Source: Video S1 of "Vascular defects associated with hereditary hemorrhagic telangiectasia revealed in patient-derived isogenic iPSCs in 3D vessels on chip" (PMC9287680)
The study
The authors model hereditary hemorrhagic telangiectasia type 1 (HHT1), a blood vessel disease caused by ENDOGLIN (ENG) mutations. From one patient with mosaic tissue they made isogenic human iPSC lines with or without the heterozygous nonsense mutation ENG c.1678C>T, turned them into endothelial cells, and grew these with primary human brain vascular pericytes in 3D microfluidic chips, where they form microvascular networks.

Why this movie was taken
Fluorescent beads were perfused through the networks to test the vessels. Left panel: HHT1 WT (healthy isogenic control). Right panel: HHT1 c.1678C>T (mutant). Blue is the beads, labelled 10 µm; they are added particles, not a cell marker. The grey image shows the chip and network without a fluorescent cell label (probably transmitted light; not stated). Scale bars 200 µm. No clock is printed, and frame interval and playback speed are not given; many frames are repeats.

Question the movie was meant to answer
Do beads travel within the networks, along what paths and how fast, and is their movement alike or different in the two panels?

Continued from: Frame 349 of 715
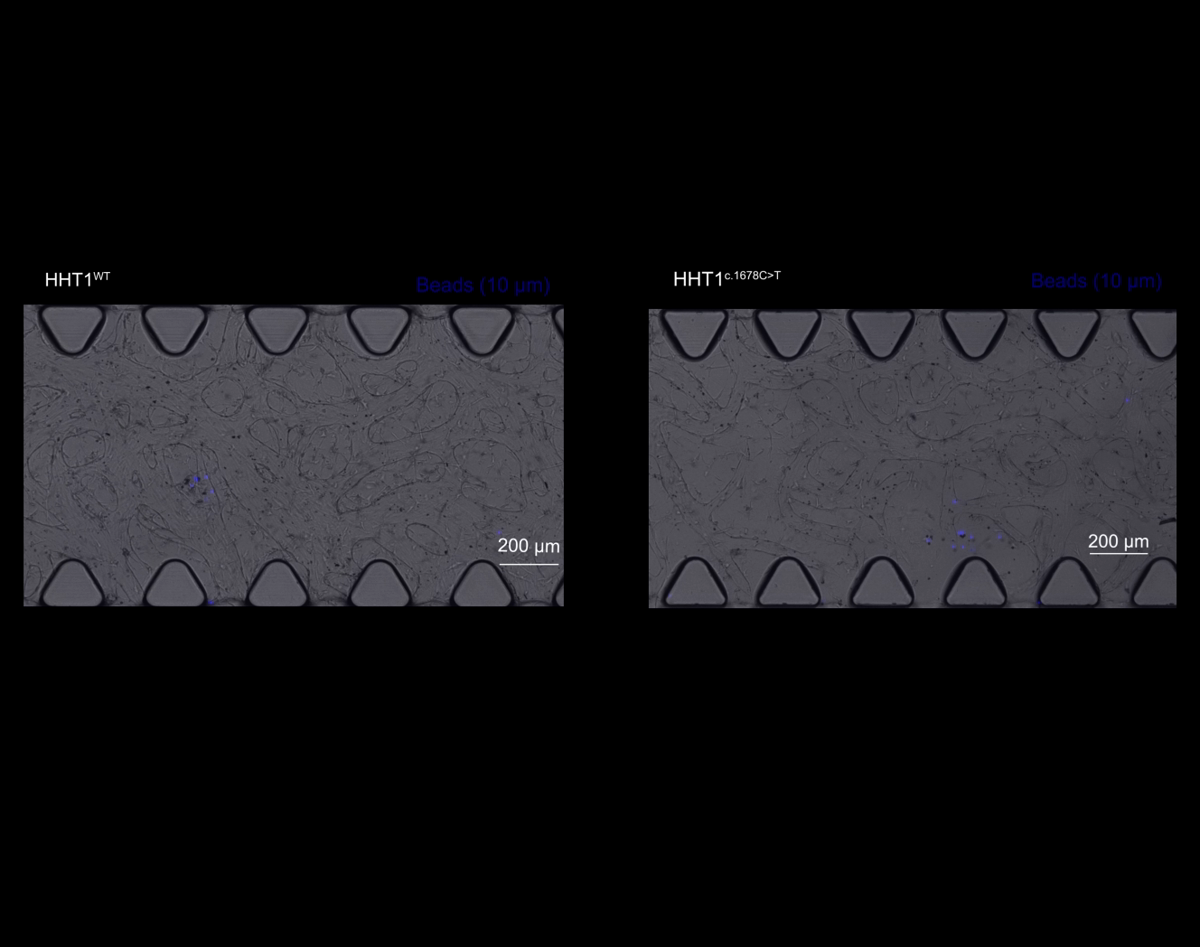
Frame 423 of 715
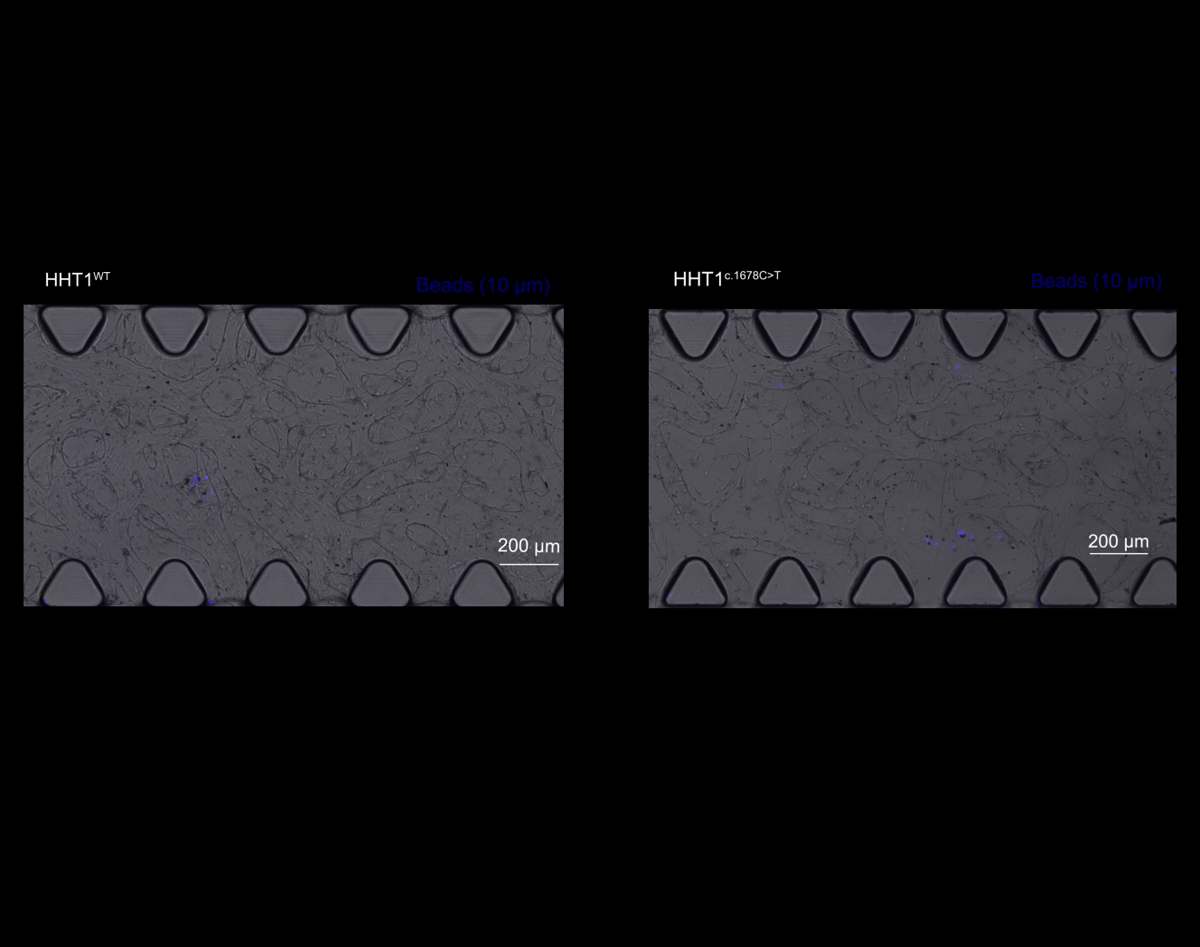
The mutant network shows another nearly complete crossing along connected lumens. The bead released near the lower group climbs between the facing walls of two matrix islands, turns at a junction to follow an island's upper margin, then heads toward the upper posts. It covers about 0.9 mm, and its pace rises from roughly 0.005 to 0.02 mm per frame. Faster flow beyond the junction probably reflects tributaries joining or a narrower path.

The mutant's far-end bead rounds a bend, speeds up, and then runs alongside the upper posts for about 0.5 mm, slowing again beside a post. Its earlier inward drift was therefore a detour, not flow opposing the overall gradient. Meanwhile, a bead in the lower group creeps only about 0.05 mm, so local speeds differ widely within one network.

The WT is still perfused, and its fastest lumen shows itself here. At the far end, several single beads appear low in the network and are next seen near the upper posts only two frames later, 0.35-0.7 mm away if each is one bead. The rest of the WT network carries few beads, probably because few are entering. Its clump-associated beads and one lower-post bead stay put.

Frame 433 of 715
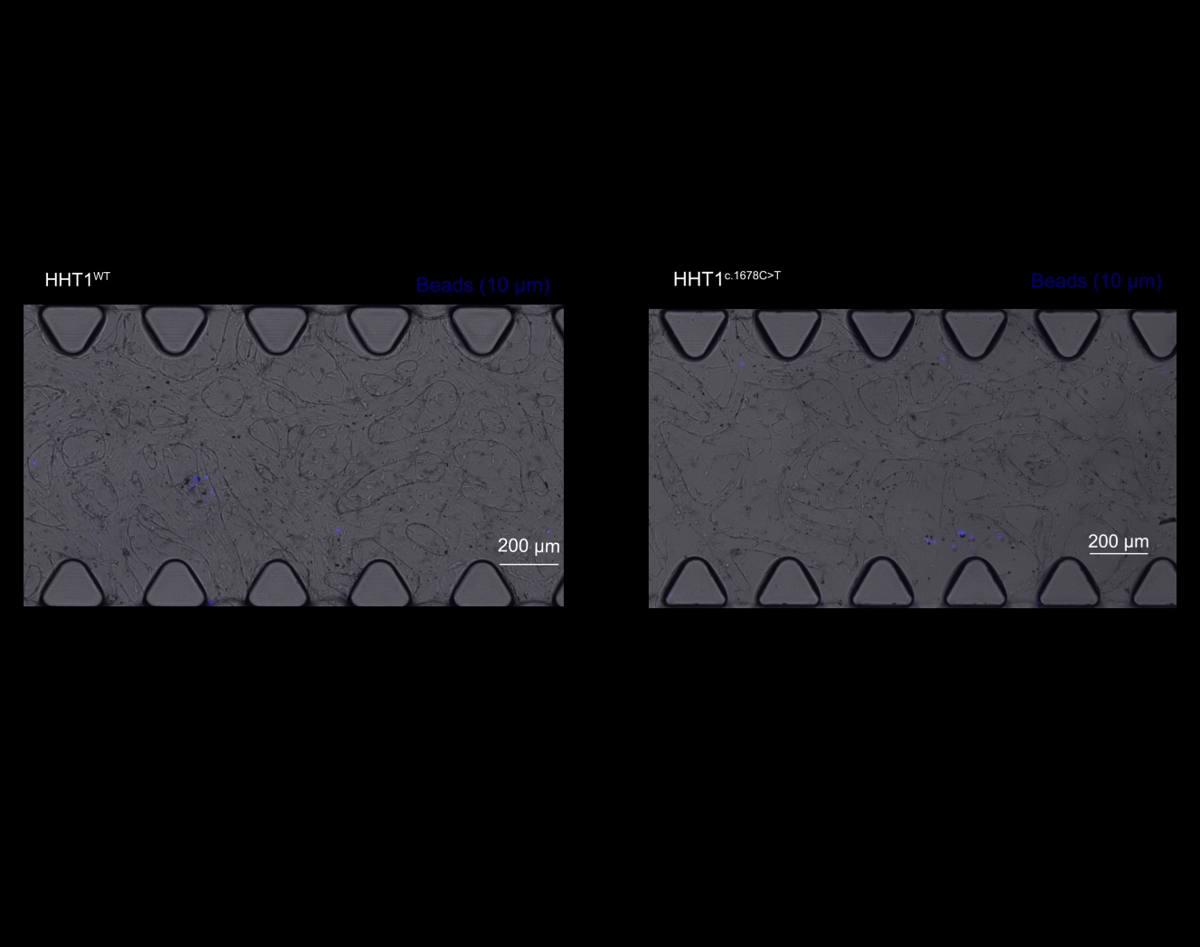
The WT network takes in beads at several openings at once. One WT bead, probably the one that had been at the foot of a lower post, climbs nearly 0.5 mm past the matrix islands at the network's end at about 0.05 mm per frame, a fairly steady pace in an open lumen. A second enters between two other lower posts and moves about 0.45 mm, turning mostly sideways, so some WT flow also follows lateral branches. A third appears near the opposite end.

In the mutant, the crossing bead turns into a gap between upper posts, the one used by earlier mutant beads, covering about 0.16 mm. Two others move more slowly: one is just entering the wide arch of the lateral lumen, where the first mutant bead also slowed, and one has only recently appeared at the far edge. Playback advances unevenly over spans this short, so small changes of pace need not mean a change in driving pressure. WT transit is about three times faster here than the fastest of these mutant beads. Most of the lodged beads in both networks stay fixed.

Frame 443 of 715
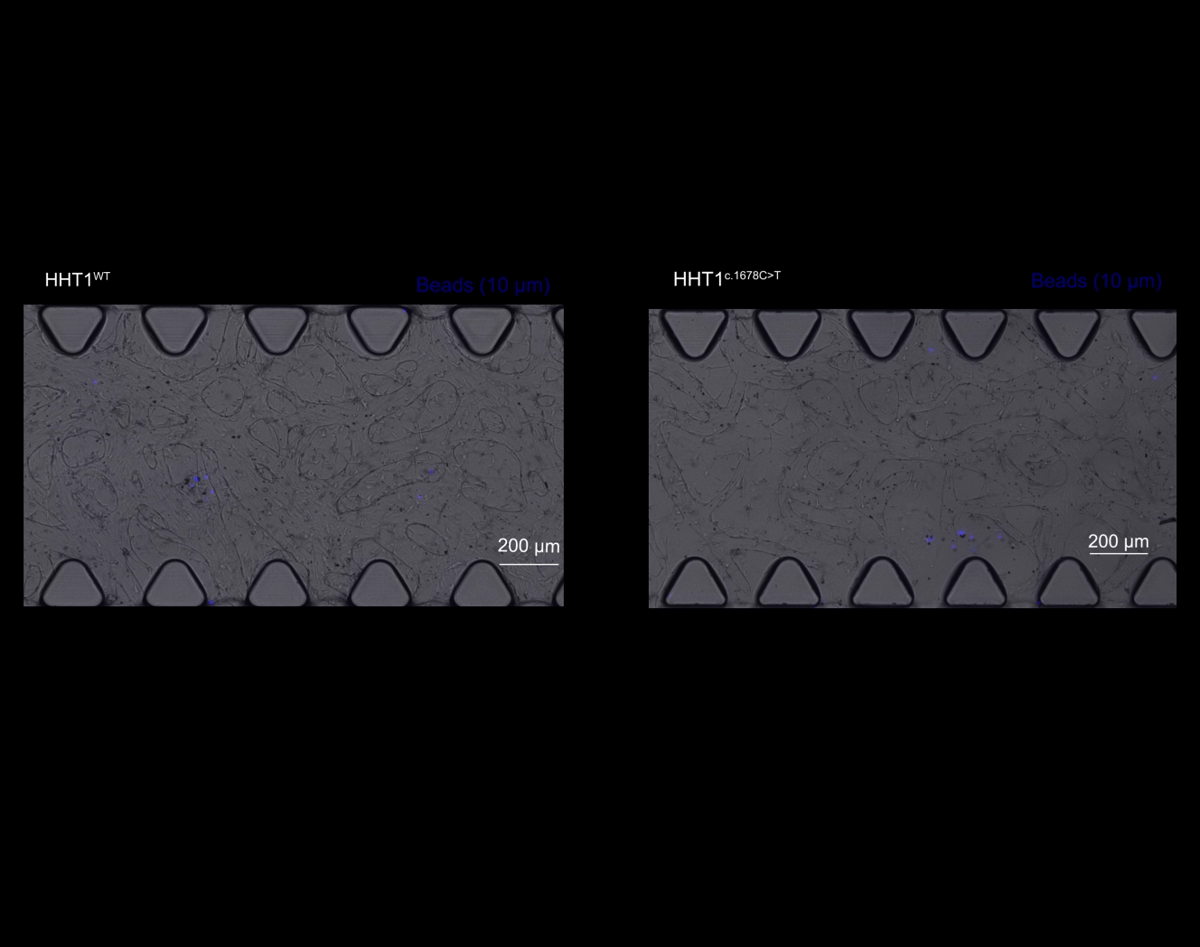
The WT network is moving several beads at once, along separate routes that all lead toward the upper channel. At one end, a bead rounds the flank of a matrix island and continues toward the upper posts, covering over 0.3 mm before slowing. The bead that had been running sideways turns up and probably crosses diagonally to near an upper-post gap, if it is the same bead. At the opposite end another probably climbs about 0.45 mm in four frames, and two new beads then rise in file nearby, the follower arriving almost where the leader had been, which suggests a shared lumen.

In the mutant, the crossing bead disappears through its upper gap within the first few frames, completing a passage that began at the lower posts. The other two advance only about 0.03-0.05 mm. One is at the crest of the arch beneath another gap and one in the sloping segment at the far end; both are places where an earlier bead also slowed, so local lumen geometry explains the pace without a network-wide fall in drive. WT flow is clearly brisker here, about tenfold per frame compared with these two, although pressure and timing may differ between chips. Lodged beads in both stay fixed.

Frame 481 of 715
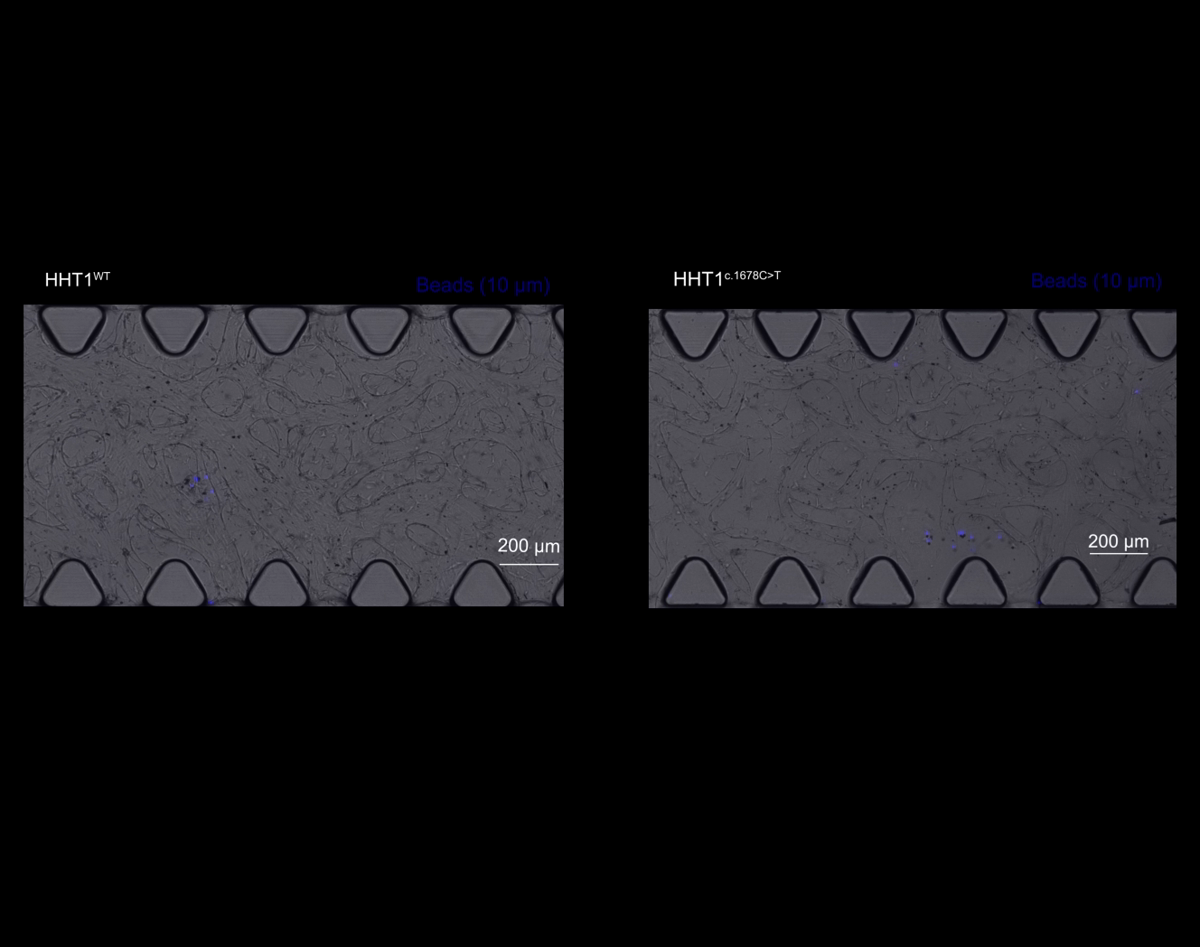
The mutant network keeps conducting along its lateral lumen without reversing. The bead beneath the upper-post gap moves out of the arch to the tip of the next post, about 0.13 mm, following the curve traced by the first mutant bead in the same direction. It is therefore passing an opening that the lumen skirts, not withdrawing from an outlet. This stretch is slow, about 0.0035 mm per frame, roughly half the speed of the first bead here; that fits a wide lumen and perhaps a weaker drive than at the start. The far-end bead continues about 0.08 mm diagonally inward along the path its predecessor took. Both beads thus move down their usual routes, and a change in flow direction is not needed to explain them.

In the WT, the file of two mid-network beads is gone by the next views, and the bead at the end of the network follows the vessel to the upper posts and leaves, consistent with continued brisk transit. Almost no beads follow, so WT flow is poorly sampled for the rest of the interval. The lodged WT beads and most of the mutant's lower group barely move, and vessel outlines are unchanged.

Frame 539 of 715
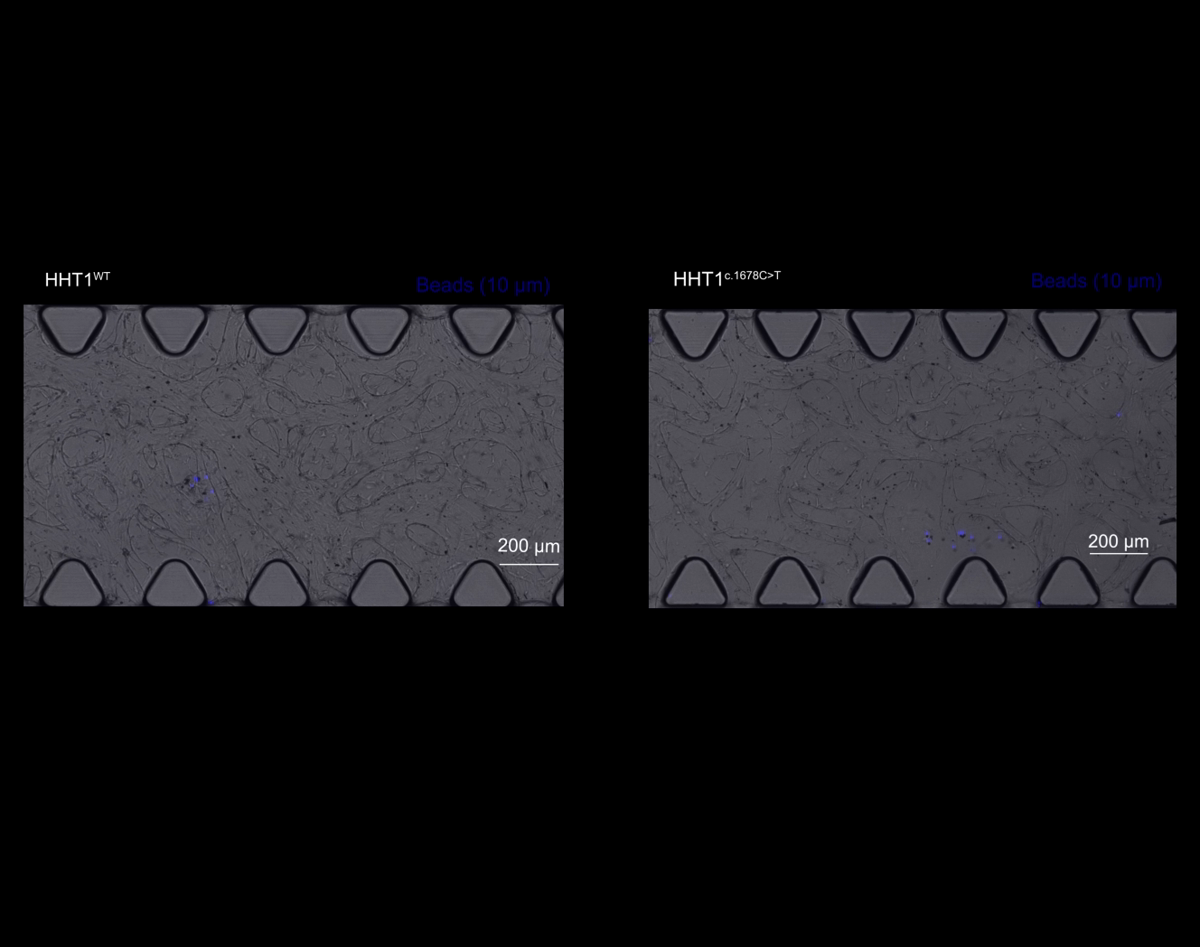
The mutant network delivers its lateral bead to the outlet. After leaving the arch the bead speeds up about fivefold, runs sideways along the posts for about 0.5 mm, and leaves through the same upper gap as the earlier mutant beads. Beads from the lower inlet and from the far end therefore converge on one outlet. The far-end bead only creeps, about 0.1 mm inward over the whole interval; its predecessor passed the same stretch in less than half the time, so flow in this segment has probably weakened, or this bead rides closer to the wall.

The WT network conducts a bead right across in about 26 frames. It enters beside a lower post at the end of the network, swings round an irregular island and over a rounded one, and slows only as it nears the upper posts, where it is lost, a path of about 1 mm at roughly 0.04 mm per frame. At the opposite end another bead climbs past a large island and is probably the one near the upper posts two frames later, almost 0.7 mm away. Lodged beads in both genotypes stay fixed.

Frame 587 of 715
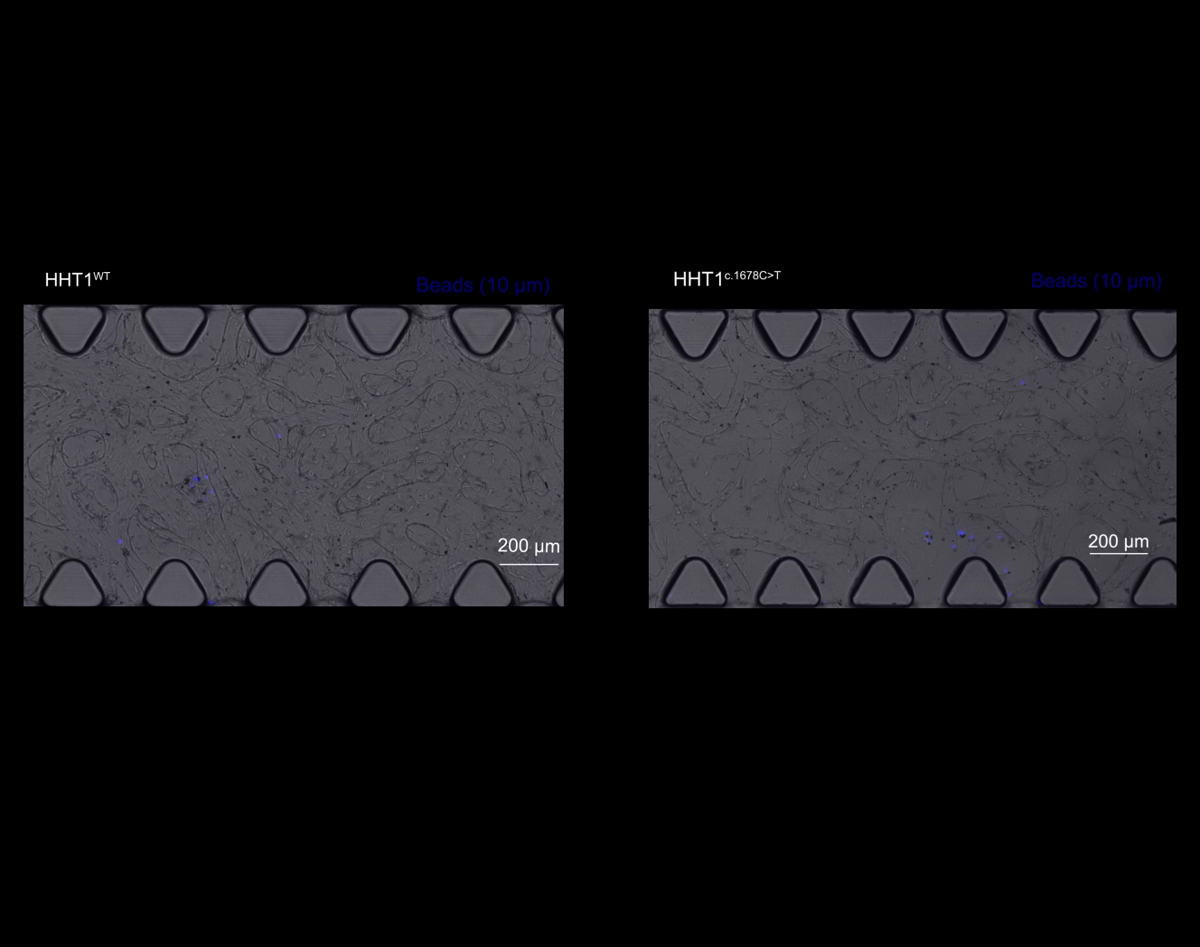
The WT network passes a train of beads along one mid-network lumen. At least three enter in turn between the same two lower posts and follow one another up past the same islands at about 0.03-0.04 mm per frame. The leader then probably bends sideways and speeds up to about 0.08 mm per frame toward an upper-post gap; the second takes the same bend. Repeated use of one path marks a well-connected vessel. Another WT bead, entering between the next pair of posts, slows to about 0.01 mm per frame beside a vessel wall, so the WT also has slow segments.

The mutant network is still perfused, and its far-end bead is back in faster flow. It barely moves at first, then rounds a bend and runs sideways and up toward the upper posts, covering about 0.4 mm in all and reaching roughly 0.015 mm per frame before easing. Its predecessor slowed and then sped up at the same places, so the change is set mainly by the lumen, not by a dead end. Another mutant bead in the lower-post gap advances only slightly. WT and mutant speeds overlap at the slow end only. Lodged beads in both stay fixed.

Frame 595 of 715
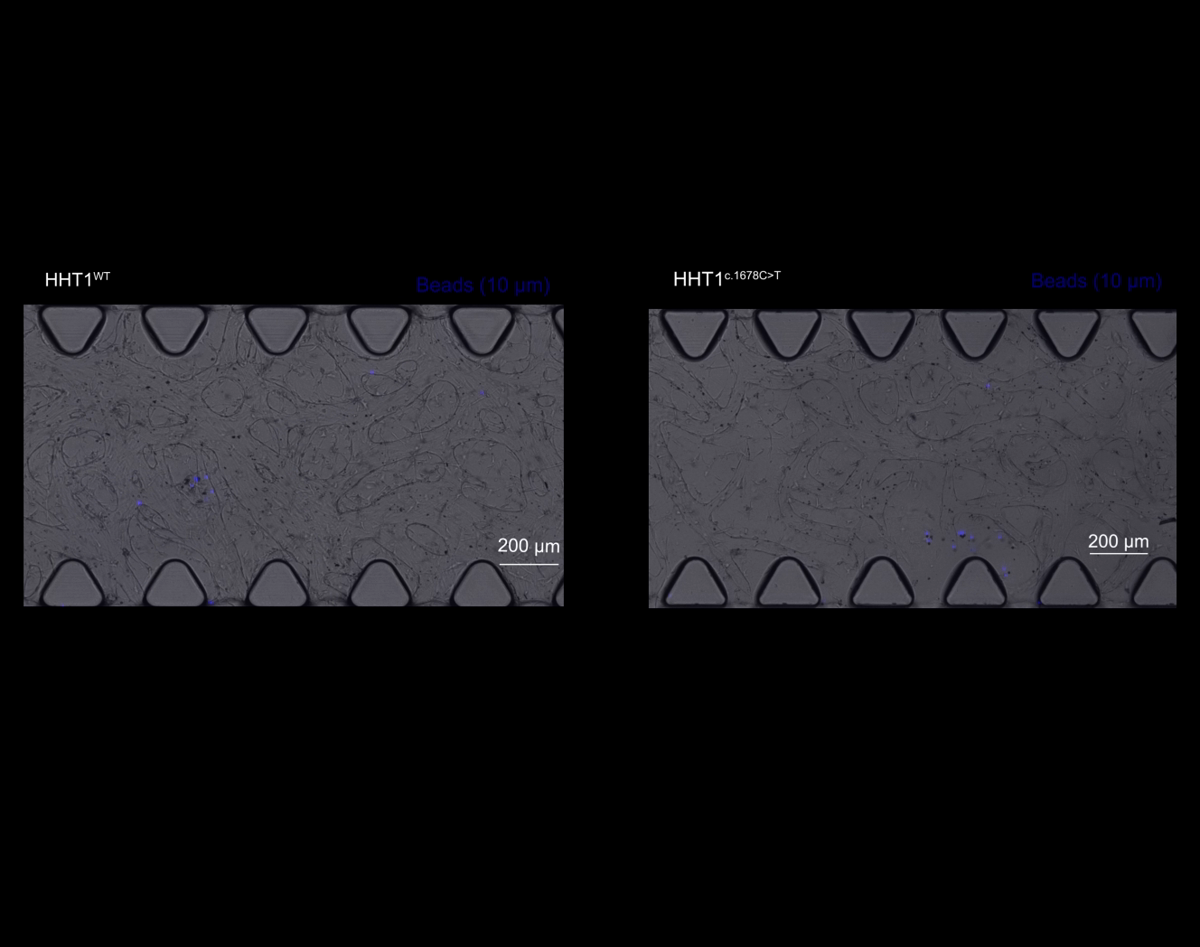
The WT network is conducting flow through at least two lumens of very different speed. From the lower-post gap, a bead climbs about 0.15 mm, following a smooth vessel wall and then passing the tip of a narrow matrix island. Its fairly steady pace suggests one continuous, open vessel. The mid-network WT bead is probably the one next seen nearly 0.3 mm away. It then bends and slows on approaching an upper post, perhaps where flow divides or the lumen widens, though a change of bead is possible. Another WT bead appears at the network's far end, its route unresolved.

In the mutant, the far-end bead turns from its upward course and runs sideways below the upper posts for about 0.12 mm, so a lateral branch still carries flow and delays exit. Its pace nearly matches the slower WT bead's at first but is somewhat lower by the end, so speeds depend on route as well as any genotype effect. The mutant bead in the lower gap has stopped advancing, and the lodged beads in both networks stay put.

